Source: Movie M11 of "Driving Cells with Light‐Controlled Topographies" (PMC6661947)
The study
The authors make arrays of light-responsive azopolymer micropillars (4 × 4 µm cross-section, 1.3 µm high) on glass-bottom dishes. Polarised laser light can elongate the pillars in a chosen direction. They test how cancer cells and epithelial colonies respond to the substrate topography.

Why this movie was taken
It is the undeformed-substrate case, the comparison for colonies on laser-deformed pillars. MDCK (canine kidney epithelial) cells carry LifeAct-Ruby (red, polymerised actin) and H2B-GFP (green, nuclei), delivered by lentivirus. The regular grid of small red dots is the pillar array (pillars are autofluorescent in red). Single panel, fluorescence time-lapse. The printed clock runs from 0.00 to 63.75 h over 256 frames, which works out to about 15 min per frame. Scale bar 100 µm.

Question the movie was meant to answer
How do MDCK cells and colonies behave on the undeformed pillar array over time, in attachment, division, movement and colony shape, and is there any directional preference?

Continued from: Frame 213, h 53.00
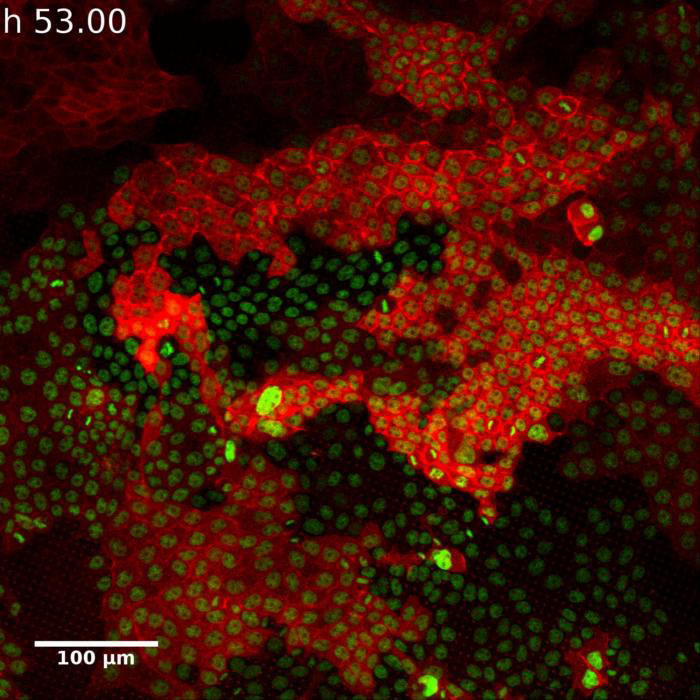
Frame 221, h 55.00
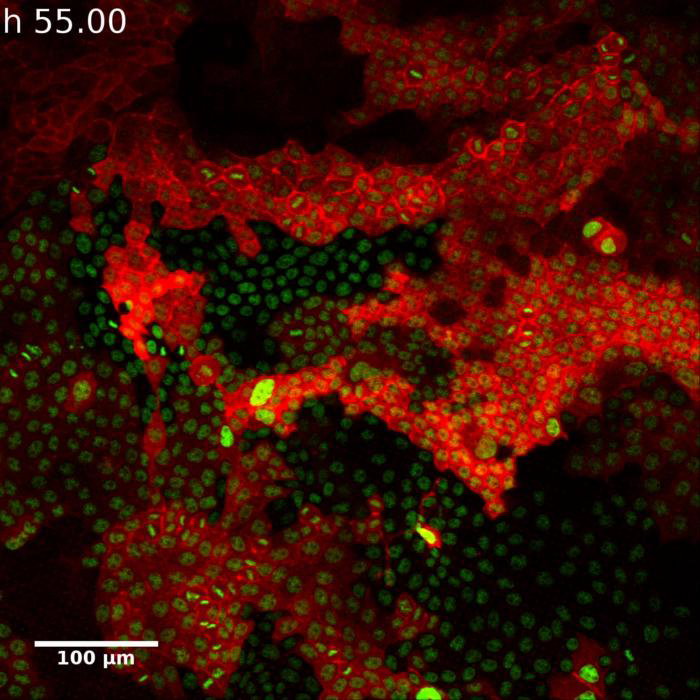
Cell division now reshapes one of the stretched connections. The elongated cell between the left cluster and the LifeAct-bright band shows condensed chromatin by 53.75 h, forms a plate by 54 h and is a round, actin-ringed mitotic cell by 54.25 h. The plate shifts and tilts without separating by 55 h, so anaphase is slow to start; tension or crowding might contribute. The other connection thins to threads on either side of a spindle-shaped cell, indicating continued pulling.

The upper sheet narrows by roughly 30 µm and divides in a local burst from about 53.75 h. The dim patch's plates mostly give way to interphase nuclei by 54.75 h, just as the lower colony fills with plates.

Above the sheet, the far upper-left colony meets the tissue beside it by about 54 h, and together they surround a bare opening of roughly 75 by 50 µm. The wider dark area next to it is a continuous layer with faint junctions and nuclei; it dims further by 54.75-55 h, better explained by weak LifeAct expression and a focal shift than by retraction.

The lobed-nucleus cell moves about 23 µm, then shrinks abruptly by 55 h, leaving branched threads: strong contraction, or perhaps early extrusion. No lattice axis emerges.

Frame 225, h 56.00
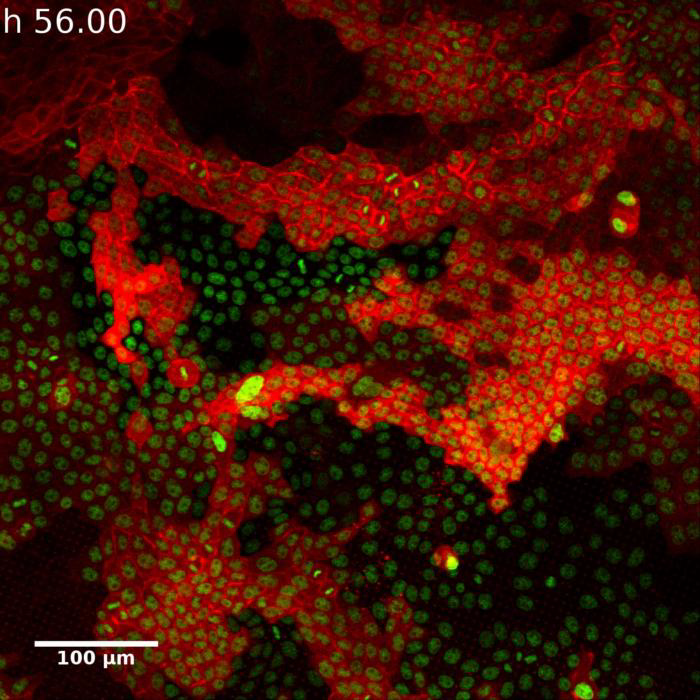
The long-delayed mitotic cell in the stretched connection keeps turning its aligned chromosomes but does not divide. Its plate, tilted at 55-55.25 h, lies edge-on again by 55.5 h and has turned nearly perpendicular by 56 h, so the spindle is probably rotating under changing cortical pull while the checkpoint may still hold back anaphase. Around it, connections yield: the thin thread below the left cluster fades, its spindle-shaped cell becomes compact, as expected of lost tension, and the cluster lengthens into a column.

The lobed-nucleus cell rounds up by 55.25 h and never respreads; its threads vanish, leaving LifeAct puncta, and its compact body moves about 25 µm farther from the colony tip. This favours detachment or dying over a brief contraction, although nuclear fragmentation is not visible.

Elsewhere division passes on: the lower colony mostly returns to interphase by 55.75 h, while the upper sheet separates chromatin at 55.25 h and the dim patch forms fresh plates. The bare opening beside the far upper-left colony shrinks to roughly 55 by 30 µm as LifeAct-dim cells with visible junctions spread around it. No lattice axis emerges.

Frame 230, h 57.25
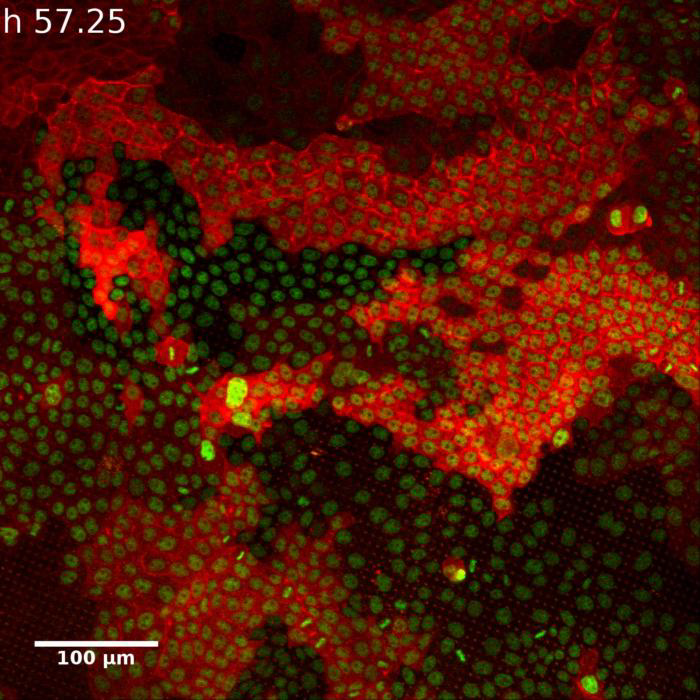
The left LifeAct-bright cluster stops lengthening and gathers into a broader mass. Its lower tip moves about 35 µm toward the upper sheet while dim-patch nuclei stream in along its flank. Contraction and upper-sheet drag probably combine, since the sheet's left corner slides outward about 25 µm.

Near its far side, the delayed mitotic cell travels about 20 µm the same way. Its plate keeps tilting and still has not separated, 3.5 h after condensation. Because the plate formed early, a delay before anaphase fits better than slow alignment, though this movie cannot show whether the checkpoint is responsible.

The bright band parts from the right-hand colony by 57.25 h, leaving a LifeAct-dim gap of roughly 15 µm. The brightest nucleus shortens and appears lobed, consistent with released tension. Dim cells probably keep the layer continuous.

Division passes on: upper-sheet and dim-patch plates resolve by about 56.75 h, then plates arise among dim cells below the right-hand colony and in the lower colony. The bare opening beside the far upper-left colony is now only about 25 by 20 µm, and the LifeAct-dim cells filling it show clear nuclei. The detached lobed-nucleus cell stays compact. No lattice axis emerges.

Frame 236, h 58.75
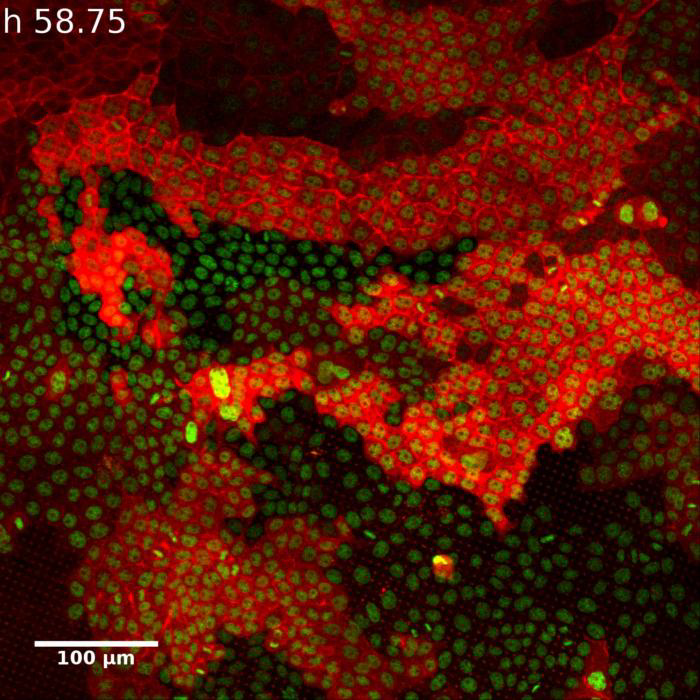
The delayed mitotic cell finally divides, which suggests that its checkpoint has been satisfied: its chromatin separates by 57.5 h, about 3.75 h after condensation, and two interphase daughters share an actin-rich junction by 58 h. The daughters travel roughly 20 µm into the left cluster's lower end, restoring a connection there. The nearby formerly spindle-shaped cell rounds and forms a plate by 58.25 h and apparently divides by 58.5 h, so losing its stretched attachments did not stop it from cycling.

A burst of plates among the LifeAct-dim cells beside the bright band at 58-58.25 h gives way to small, closely spaced nuclei by 58.75 h. These divisions and inward movement probably shrink the adjoining nucleus-poor area. The upper sheet's blunt wedge thins into a narrow finger as dim-patch cells crowd alongside, suggesting shear. Above it, the last bare opening beside the far upper-left colony closes by about 58.5 h, completing that merger.

The band extends a thin process toward the left cluster while its brightest nucleus moves about 15 µm that way; the right-hand colony follows, leaving their gap narrow. No lattice axis emerges.

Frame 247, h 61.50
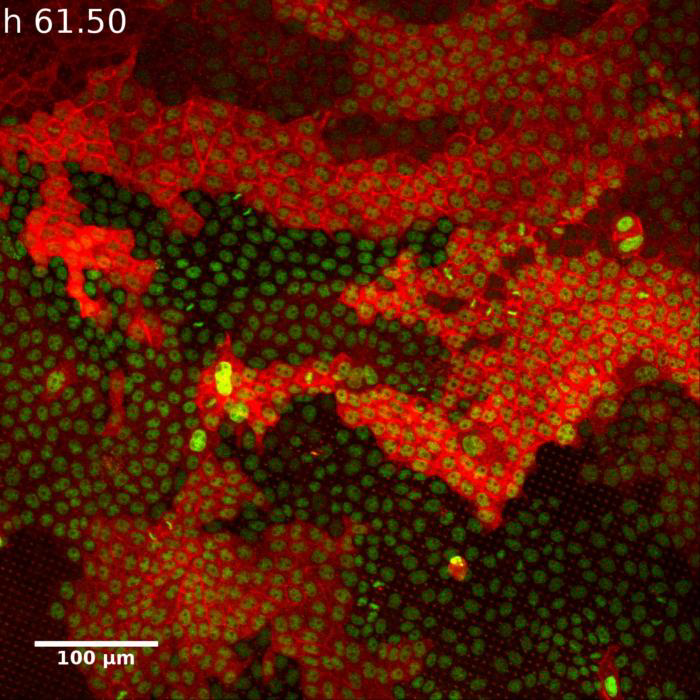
The left LifeAct-bright cluster is towed toward the left colony with the upper sheet's corner, both moving about 25-35 µm. Their connection broadens, favouring shared tissue transport over independent crawling. The cluster's trailing flank draws into a point by 59.75-60 h, then blunts by 61.5 h as its attachment yields or the protrusion retracts. Small chromatin fragments at that tip from about 60.5 h suggest a dying cell there.

Behind the cluster, dim-patch nuclei space out and occupy the nucleus-poor area, so cells probably spread to relieve crowding while division adds more. Plates arise beside the bright band at 59.25 h, in the dim patch around 60 h and in the right-hand colony by 61-61.5 h.

The band nearly rejoins the right-hand colony. Its brightest-nucleus cell loses its process toward the cluster and points a new one into the dim patch. The rounded pair in the upper sheet turns about 90° by 59.75 h, still compact and unspread. The detached lobed-nucleus cell drifts roughly 12 µm without respreading. No lattice axis emerges.

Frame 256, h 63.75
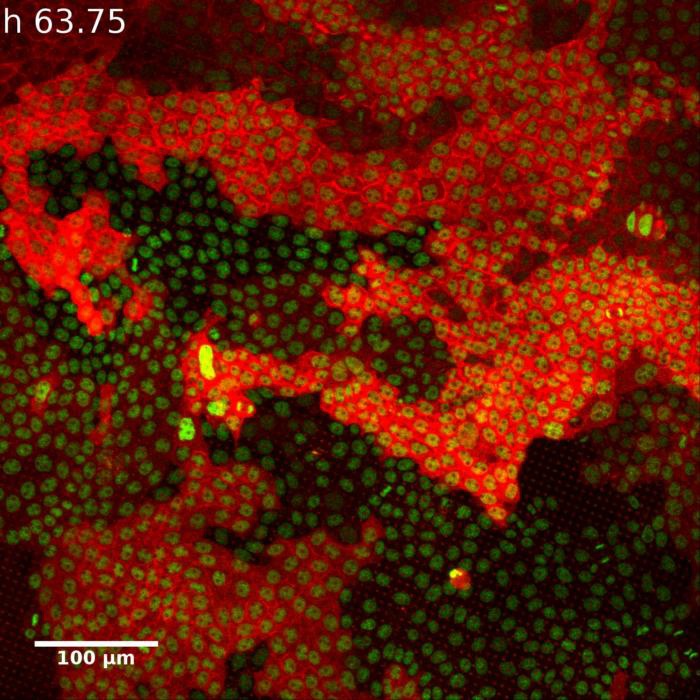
The merged epithelium ends the movie still flowing and dividing. The LifeAct-bright cluster moves another 15-20 µm toward the left colony while its hooked lower arm extends the other way. The nearby side lobe retracts toward the cluster, and LifeAct-dim cells stay lodged between them. Several plates appear among the cells below the arm at 63 h, giving way to small, crowded nuclei by 63.75 h, so division adds cells as the tissue shears.

The band is again continuous with the right-hand colony, so their separation was reversible. Its brightest-nucleus cell swings its process from the left cluster (62.25-62.5 h) to the opposite side by 63.5 h, probably exploring or responding to changing junctional pull. The rounded pair turns about 90° again without spreading; the detached lobed-nucleus cell stays compact.

Over nearly 64 h, the islands became a largely continuous sheet through migration and division. Its varied flow directions suggest no strong guidance by the undeformed lattice, though a weak bias would require tracking.

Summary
MDCK cells spread by actin-driven protrusion, stay joined through contractile junctions and multiply, so islands on the pillars grow, meet and fuse. At 0 h the cells were attached in separate islands of a few to about two dozen nuclei. Division and edge migration joined the central, right-hand and lower colonies by about 8-24 h, and the upper islands by about 30 h. The bay between them became an enclosed hole at about 25-26 h, reopened slightly near 28 and 35 h and closed by 41.75 h, probably mainly by crawling and spreading. The left colony joined at about 43 h and the far upper-left colony at about 54 h, with the bare opening beside it closed by about 58.5 h. From about 46 h the layer behaved like a flowing, stretchable tissue: LifeAct-bright groups elongated, split and reconnected while LifeAct-dim cells spread and crowded again between them. Divisions came in local bursts throughout, and a few cells appeared to die or detach. By 63.75 h most of the field was a nuclei-dense, largely continuous sheet, still moving.

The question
The movie answers partly. Initial attachment is not shown, because cells are already spread at 0 h. Growth, division and merging are clear from 0, 38.5 and 63.75 h: colonies keep irregular outlines, remain cohesive and fuse. Movement is collective, with local displacement typically 7-9 µm/h and a few cells threading through the sheet faster. I found no consistent directional preference: protrusions at 8-24 h point different ways, the hole narrowed along both lattice directions (28-32 h), and local flow after about 10 h showed almost no common axis (axial order about 0.01, where 1 is perfect alignment) and no robust bias toward the pillar rows. The field drifts by about 14 µm, mostly in the first 8 h, so early shifts must allow for it. A weak bias of single cells is not excluded without tracking, and the lattice's own effect needs a flat control and the deformed-pillar movies.

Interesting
First, mitoses cluster in space and time (37.5, 41.75, 51.75, 55 and 58 h), often within patches of similar LifeAct level. Clonal synchrony is likely; stretch-triggered division is possible. I am confident of clustering by eye, less of its cause. Lineage tracking with a FUCCI cell-cycle reporter, tested against randomised positions, plus controlled stretch, would separate them.

Second, a lobed-nucleus cell with strong H2B signal left the right-hand colony at about 22 h, crossed into the LifeAct-dim patch and returned by 32 h. It then travelled roughly 110 µm by 38.5 h and far beyond its neighbours, reversed by 50 h, rounded at 55.25 h and stayed compact. It may be polyploid or abnormal and eventually extruded. Its path is clear, its fate uncertain. DNA-content measurement, z-stacks and a caspase reporter would test this.

Third, a cell in a stretched connection took about 3.75 h from condensation to anaphase (53.75-57.5 h), although its plate had formed by 54 h and then kept turning. Tension may delay spindle positioning or anaphase. In tight micropillar confinement, MDCK cells unable to round or escape could not orient their spindles properly (PMC4696517), but this cell rounded fully, so failed rounding is an unlikely cause. This is one cell, so confidence is low. Laser-cutting connections and imaging spindles with a checkpoint reporter would test it.

